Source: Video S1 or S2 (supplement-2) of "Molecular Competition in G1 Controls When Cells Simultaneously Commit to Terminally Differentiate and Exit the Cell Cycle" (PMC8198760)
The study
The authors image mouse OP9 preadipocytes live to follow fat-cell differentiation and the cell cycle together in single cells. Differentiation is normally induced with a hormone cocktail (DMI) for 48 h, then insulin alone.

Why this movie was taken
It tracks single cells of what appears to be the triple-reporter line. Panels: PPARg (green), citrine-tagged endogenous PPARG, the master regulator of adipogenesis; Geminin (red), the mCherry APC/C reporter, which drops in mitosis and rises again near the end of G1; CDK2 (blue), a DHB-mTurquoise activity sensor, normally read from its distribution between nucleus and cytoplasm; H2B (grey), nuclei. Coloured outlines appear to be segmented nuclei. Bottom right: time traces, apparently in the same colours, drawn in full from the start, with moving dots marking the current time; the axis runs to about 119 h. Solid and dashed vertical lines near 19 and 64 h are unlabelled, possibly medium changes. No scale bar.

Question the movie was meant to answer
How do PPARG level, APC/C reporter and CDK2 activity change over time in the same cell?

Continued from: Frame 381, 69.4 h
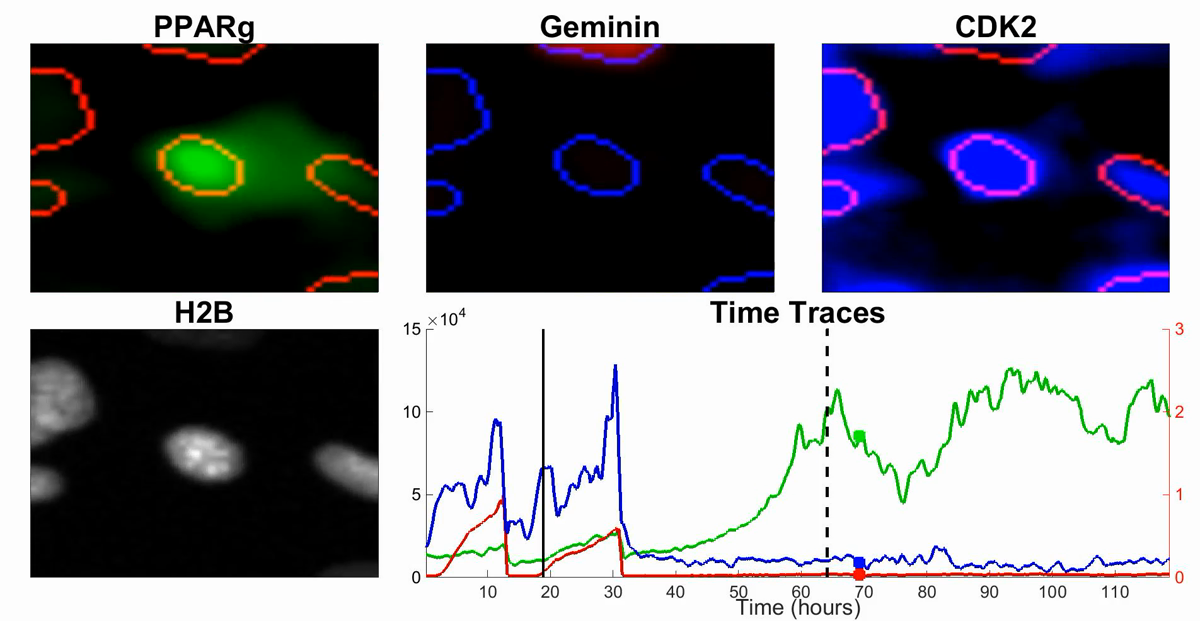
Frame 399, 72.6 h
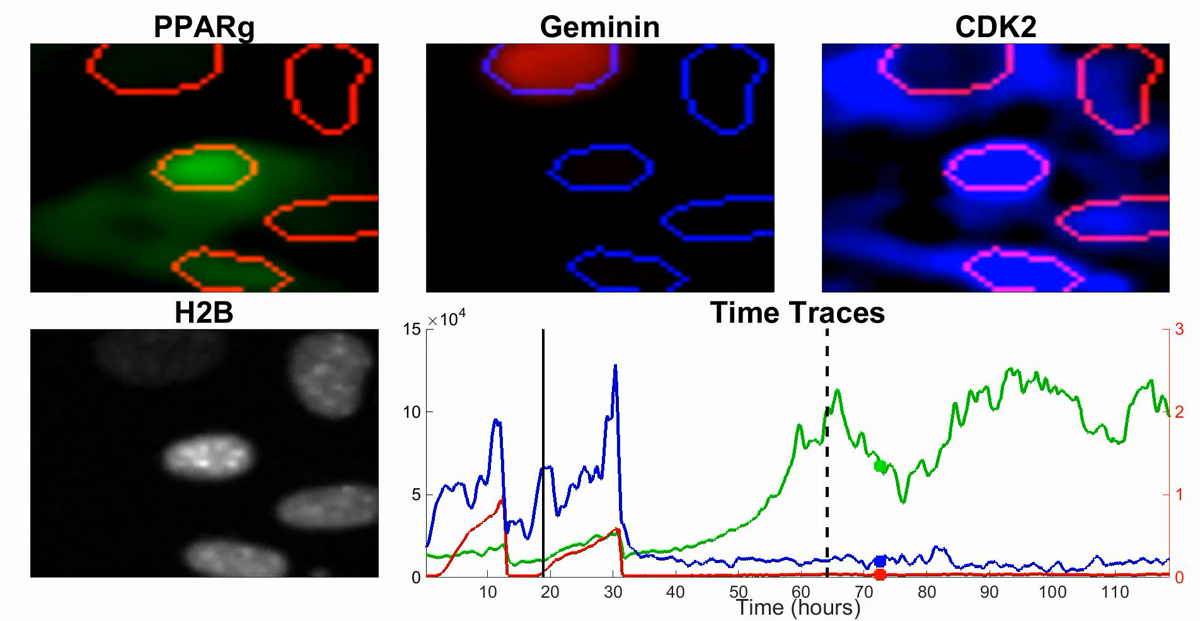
The tracked preadipocyte is losing PPARG again while remaining arrested, so arrest alone does not hold PPARG at its peak. Its trace falls by about a fifth in 3 h, equivalent to a half-life near 9 h. PPARG protein is known to turn over considerably faster, so synthesis has probably weakened rather than stopped, with residual feedback a plausible source. By 72.6 h the cell has redirected its body to the other side of the nucleus and spread broadly. Spreading should not lower total nuclear PPARG, and nuclear brightness falls too, so most of the loss is probably real, with thinner overlying cytoplasm a smaller contribution.

DHB stays strongly nuclear and Geminin at background. The small CDK2 dip near 70.5–71 h reverses as DHB-bright neighbours crowd in, supporting the earlier suspicion that surrounding signal, not kinase activity, drives these wobbles.

The large Geminin-positive neighbour excludes DHB and has little PPARG, placing it in S/G2 about 8 h after the dashed line. Geminin-negative neighbours differ: most remain PPARG-low, but one with nuclear DHB carries roughly half the tracked cell's concentration, so arrested cells reach graded rather than uniform PPARG levels.

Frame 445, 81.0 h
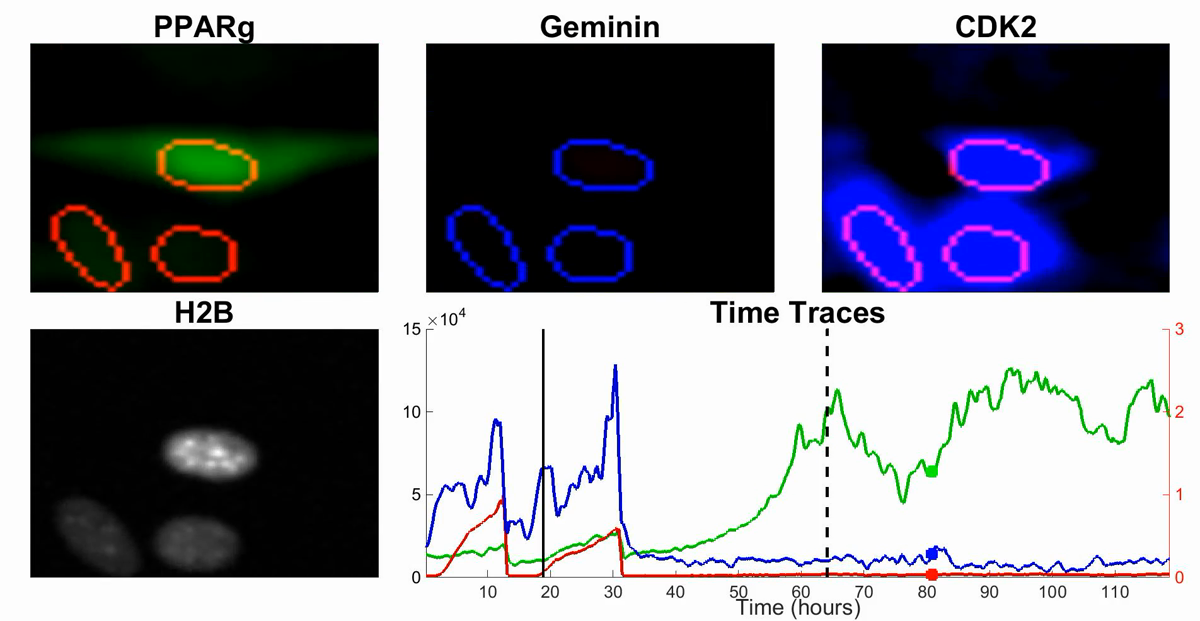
The tracked preadipocyte stops losing PPARG and begins to regain it without leaving arrest. PPARG drifts down until about 75.4 h, drops sharply to a trough near 76.5 h at roughly 40% of its 66 h peak, rebounds by 78.3 h and stands at 81.0 h close to its 72.6 h level. The cytoplasmic signal falls by about two thirds and then recovers along with the nuclear signal, while nuclear size hardly changes, so the sharpest part of the trough may be partly measurement or overlying cytoplasm rather than turnover. Each H2B image is scaled to its own maximum, so steady H2B cannot rule out a focus change. Even there, PPARG stays at least three times its pre-induction level. If DMI was removed at the dashed line, continued synthesis, probably through C/EBPα feedback with insulin support, is now balancing degradation.

Geminin stays at background and DHB strongly nuclear. The small CDK2 rise at 81.0 h coincides with DHB-bright neighbours crowding in, so it probably does not signal re-entry. Those arrested neighbours remain PPARG-low. The tracked cell narrows into a long spindle, still not visibly adipocyte-like.

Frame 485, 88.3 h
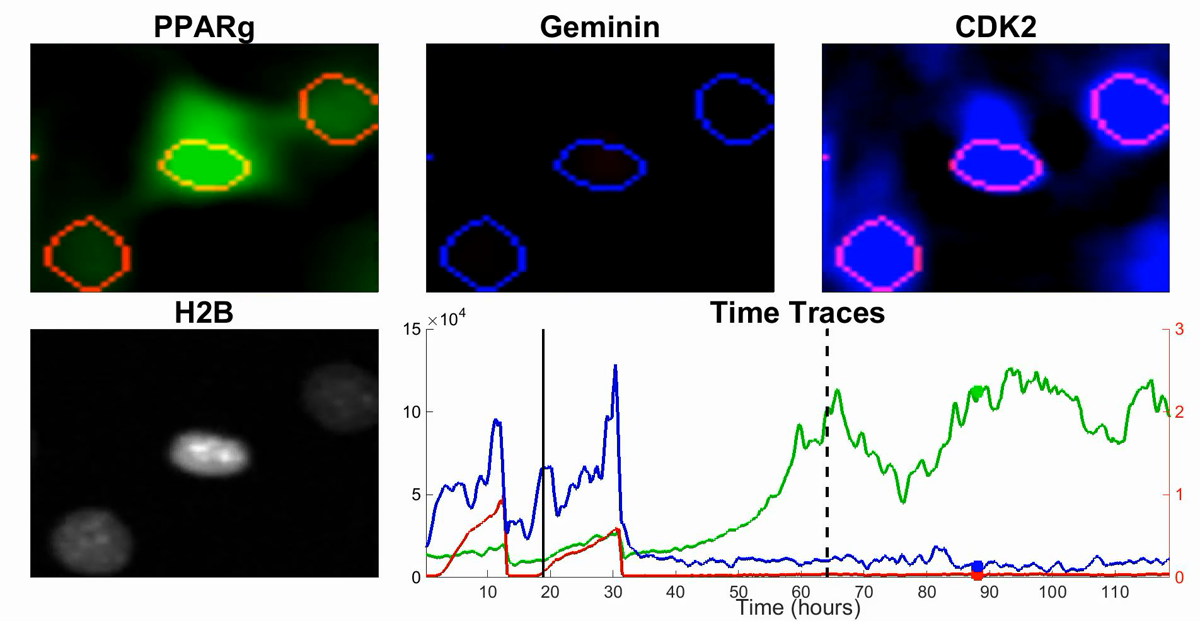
The tracked preadipocyte rebuilds PPARG to about its 66 h peak while staying arrested, roughly 24 h after the dashed line. PPARG rises about 1.75-fold in 7 h, with a jump of nearly a third between 83.4 and 84.7 h and a brief setback at 86.0 h. If DMI was removed at that line, this is the strongest sign yet of self-sustaining feedback, probably through C/EBPα with insulin support; in other OP9 cells PPARG likewise keeps rising after the stimulus is removed [PMC9721491]. The spindle gathers into a compact, angular body and the nucleus shrinks somewhat. Shrinkage should not raise total nuclear PPARG, though thicker PPARG-bearing cytoplasm over the nucleus may add some.

Geminin stays at background. The CDK2 reading falls by 84.7 h even though two neighbours press close, so crowding does not explain the 81–83 h bump well. The cell's own cytoplasmic DHB was then bright beside the nucleus, suggesting thick cytoplasm or a small, transient CDK2 rise.

Some arrested neighbours now carry clear nuclear PPARG, up to about a third of the tracked cell's concentration and similar to what the tracked cell itself had at its 76.5 h trough. Others remain lower, so responses are graded.

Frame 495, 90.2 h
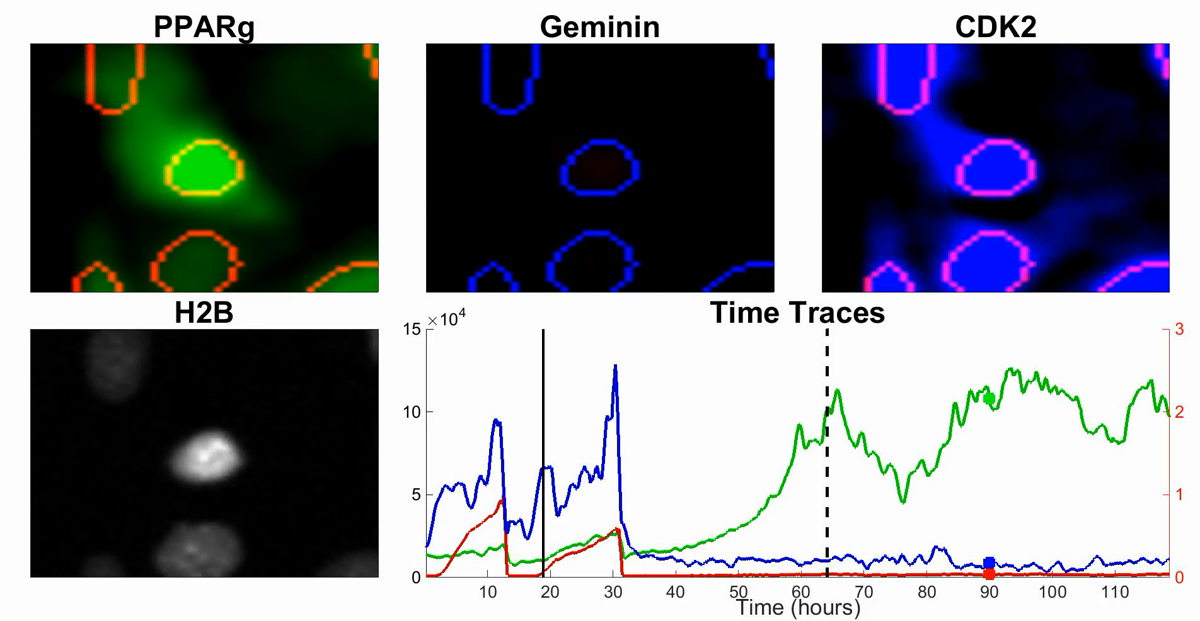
The tracked preadipocyte holds PPARG near its earlier peak and stays arrested. The trace gains a few percent by 89.6 h, then loses about 7% by 90.2 h. PPARG turnover could account for that loss, but the nucleus also changes from oval to nearly round and back to a short oval while the body shifts and thins, so it is no evidence that feedback is failing.

Geminin stays at background and the CDK2 reading stays low, despite bright DHB in the cytoplasm on one side of the nucleus. PPARG-channel signal fills the same region, so this probably marks thick cytoplasm rather than sensor export. That weakens the similar cue for a transient CDK2 rise at 81–83 h, although the rise in the trace remains unexplained.

Crowding neighbours with nuclear DHB and no Geminin carry lower but clear PPARG, roughly a fifth to a third of the tracked cell's concentration and more than the arrested neighbours at 81 h. Whether these are the same cells is unknown, so the movie cannot say whether contact with the tracked cell matters; a shared response to the medium is as likely.

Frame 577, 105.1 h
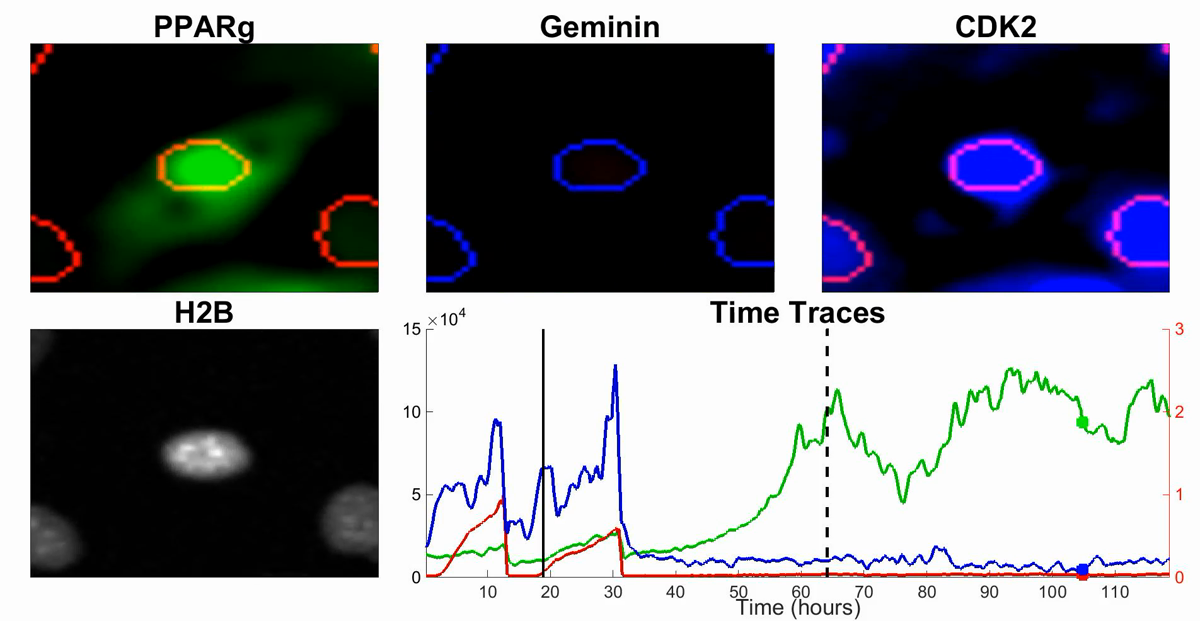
The tracked preadipocyte sustains its highest PPARG yet, then begins a partial decline without leaving arrest. PPARG peaks near 93–94 h, stays close to that level until about 98 h, drifts down and then falls faster after 102.6 h, ending roughly a quarter below the peak. It remains about seven times its pre-induction level about 40 h after the dashed line. If DMI was removed there, synthesis is still largely keeping pace with PPARG's rapid turnover, consistent with C/EBPα feedback. The compact cell spreads into a broad spindle and its cytoplasmic PPARG-channel signal weakens, so thinner cytoplasm over the nucleus may contribute to the late fall, but the nucleus does not clearly change size.

DHB stays strongly nuclear and Geminin at background, so PPARG again varies without cell-cycle re-entry. Neighbours differ: some Geminin-negative cells remain PPARG-low, but at 103–104 h another with nuclear DHB reaches about half the tracked cell's concentration, so high PPARG is not unique to the tracked cell.

By 105.1 h, small dark gaps interrupt the cytoplasmic PPARG-channel signal beside the nucleus. They could be early lipid droplets excluding protein, but vacuoles or thin cytoplasm are equally possible without a lipid stain.

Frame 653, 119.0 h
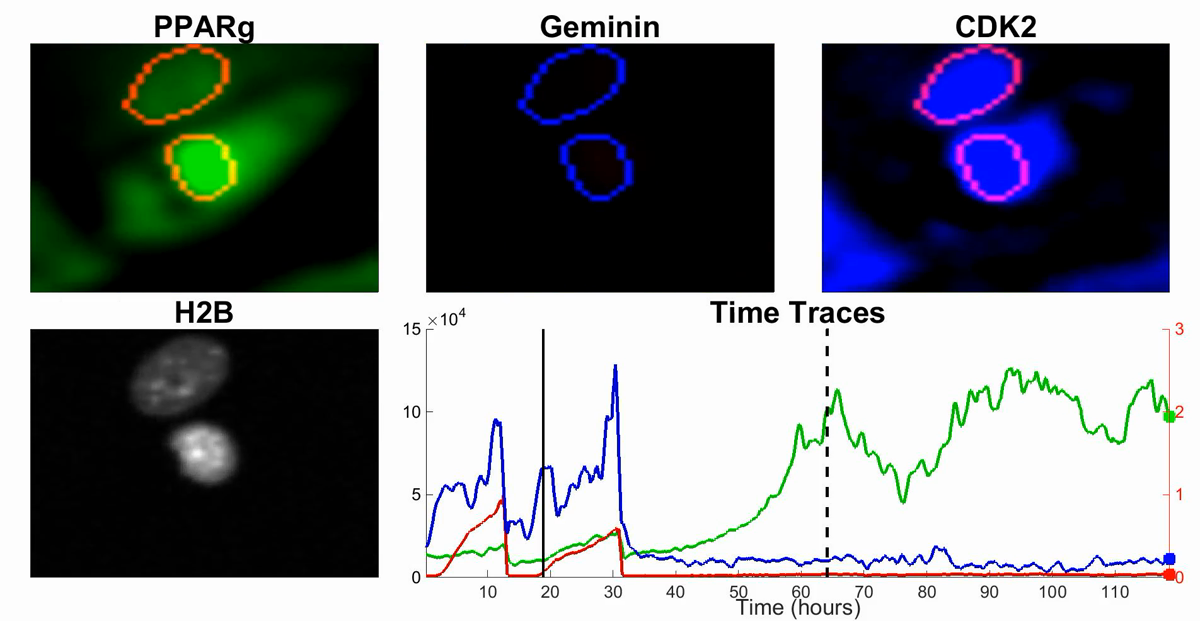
The tracked preadipocyte ends the movie PPARG-high and arrested about 55 h after the dashed line. PPARG declines to a trough near 110–111 h, rises about 45% to a peak near 116 h, then fluctuates and ends roughly a fifth below that peak, still at least seven times its pre-induction level. If DMI was removed at that line, this is consistent with feedback sustaining PPARG near a high set point; part of the fluctuation is probably geometric, as the nucleus and body keep changing shape.

Geminin stays at background, and DHB stays strongly nuclear, even though thick cytoplasm beside the nucleus also carries DHB and PPARG-channel signal. The order in this lineage is therefore a modest PPARG rise during its last cycle, CDK2 shutdown, then the main climb.

Other arrested cells follow to different extents. Near 108 h a passing neighbour with nuclear DHB and no Geminin is almost as PPARG-rich as the tracked cell, and one arriving by 116.6 h has modest PPARG. A small, round dark gap stays beside the tracked nucleus from 105 to about 111 h, excluding both PPARG-channel and DHB signal at 108.8 h. That persistence favours a vacuole or lipid droplet over briefly thin cytoplasm, but only a lipid stain could tell which. Mature adipocyte morphology is not visible.

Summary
OP9 preadipocytes choose between dividing and building up PPARG, which, as known from other work, can lock in fat-cell fate through C/EBPα and FABP4 feedback [PMC9721491]. The tracked cell starts G1-like at 0 h. CDK2 rises by about 2.4 h, Geminin follows, and the cell visibly divides at 12.4–12.8 h. Its daughter, carrying a micronucleus-like body, spends about 6 h in G1 with a brief CDK2 dip, then re-enters S phase around 19 h, where the solid line may mark DMI addition. Total nuclear PPARG rises about 2.4-fold during this cycle and concentration about 1.8-fold. After division at 31 h, CDK2 falls below its starting level by about 33 h, Geminin stays absent and no further division occurs.

Division halves total PPARG without lowering its nuclear concentration. PPARG then climbs slowly, accelerates after about 42 h and reaches about eight times its 0 h total near 66 h. It falls to 40% of that peak by 76.5 h, soon after the dashed line, recovers above it by 93–94 h and ends high at 119 h. Mature adipocyte morphology never becomes visible.

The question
In this lineage, CDK2 rises before Geminin in both cycles, and PPARG stays low or rises modestly while the cell cycles. CDK2 shuts down after the 31 h division, and the main PPARG climb follows in an arrested cell. The traces and the 0, 31.4, 68.3, 81 and 119 h frames show this clearly, so the movie answers the descriptive question for one lineage. It only partly addresses cause. Low-CDK2, Geminin-negative neighbours range from PPARG-low (68.3 and 81 h) to nearly as high as the tracked cell (108 h), while the few Geminin-positive neighbours seen after 33 h stay PPARG-low. Arrest thus accompanies high PPARG without ensuring it. The order may vary: in the paper's companion movie PPARG climbs about 2.5-fold before the last division, mostly while Geminin is rising. Whether PPARG drives exit, and when commitment occurs, remains open.

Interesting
1. PPARG dips and rebounds after the dashed line without cell-cycle re-entry. A committed cell may briefly lose hormone-driven synthesis before feedback restores PPARG. The companion lineage also loses about a third of its PPARG after a dashed line at 48 h, then recovers. A daily rhythm is an alternative: peaks near 66, 94 and 116 h are roughly a day apart, and circadian C/EBPα modulates PPARG in these cells [PMC9388110]. Moderately sure that the dip is real. Test: a clock reporter, and mock medium changes with and without DMI.

2. PPARG-channel signal fills the cytoplasm, strongly at 68.3 and 119 h. It could be newly made or retained PPARG, cleaved citrine, out-of-focus light or autofluorescence. The signal is definite, its source uncertain. Test: immunostaining, untagged controls and fractionation.

3. A small H2B-positive body appears after the first division, stays with the daughter for 17 h, and may pass to the sister at the second. If it is a micronucleus, replication-linked DNA damage could have helped the final exit, since such damage raises p21 and blocks CDK2 in daughters of other cells [PMC5364389]. Low confidence from one lineage. Test: image p21 and a damage marker, and compare lineages with and without such bodies.

4. In the last cycle Geminin peaks about 40% lower than in the first, while CDK2 peaks about a third higher. Induction may remodel the cycle, but CDK1 or reporter drift could explain it. Low confidence. Test: compare many induced and uninduced lineages.

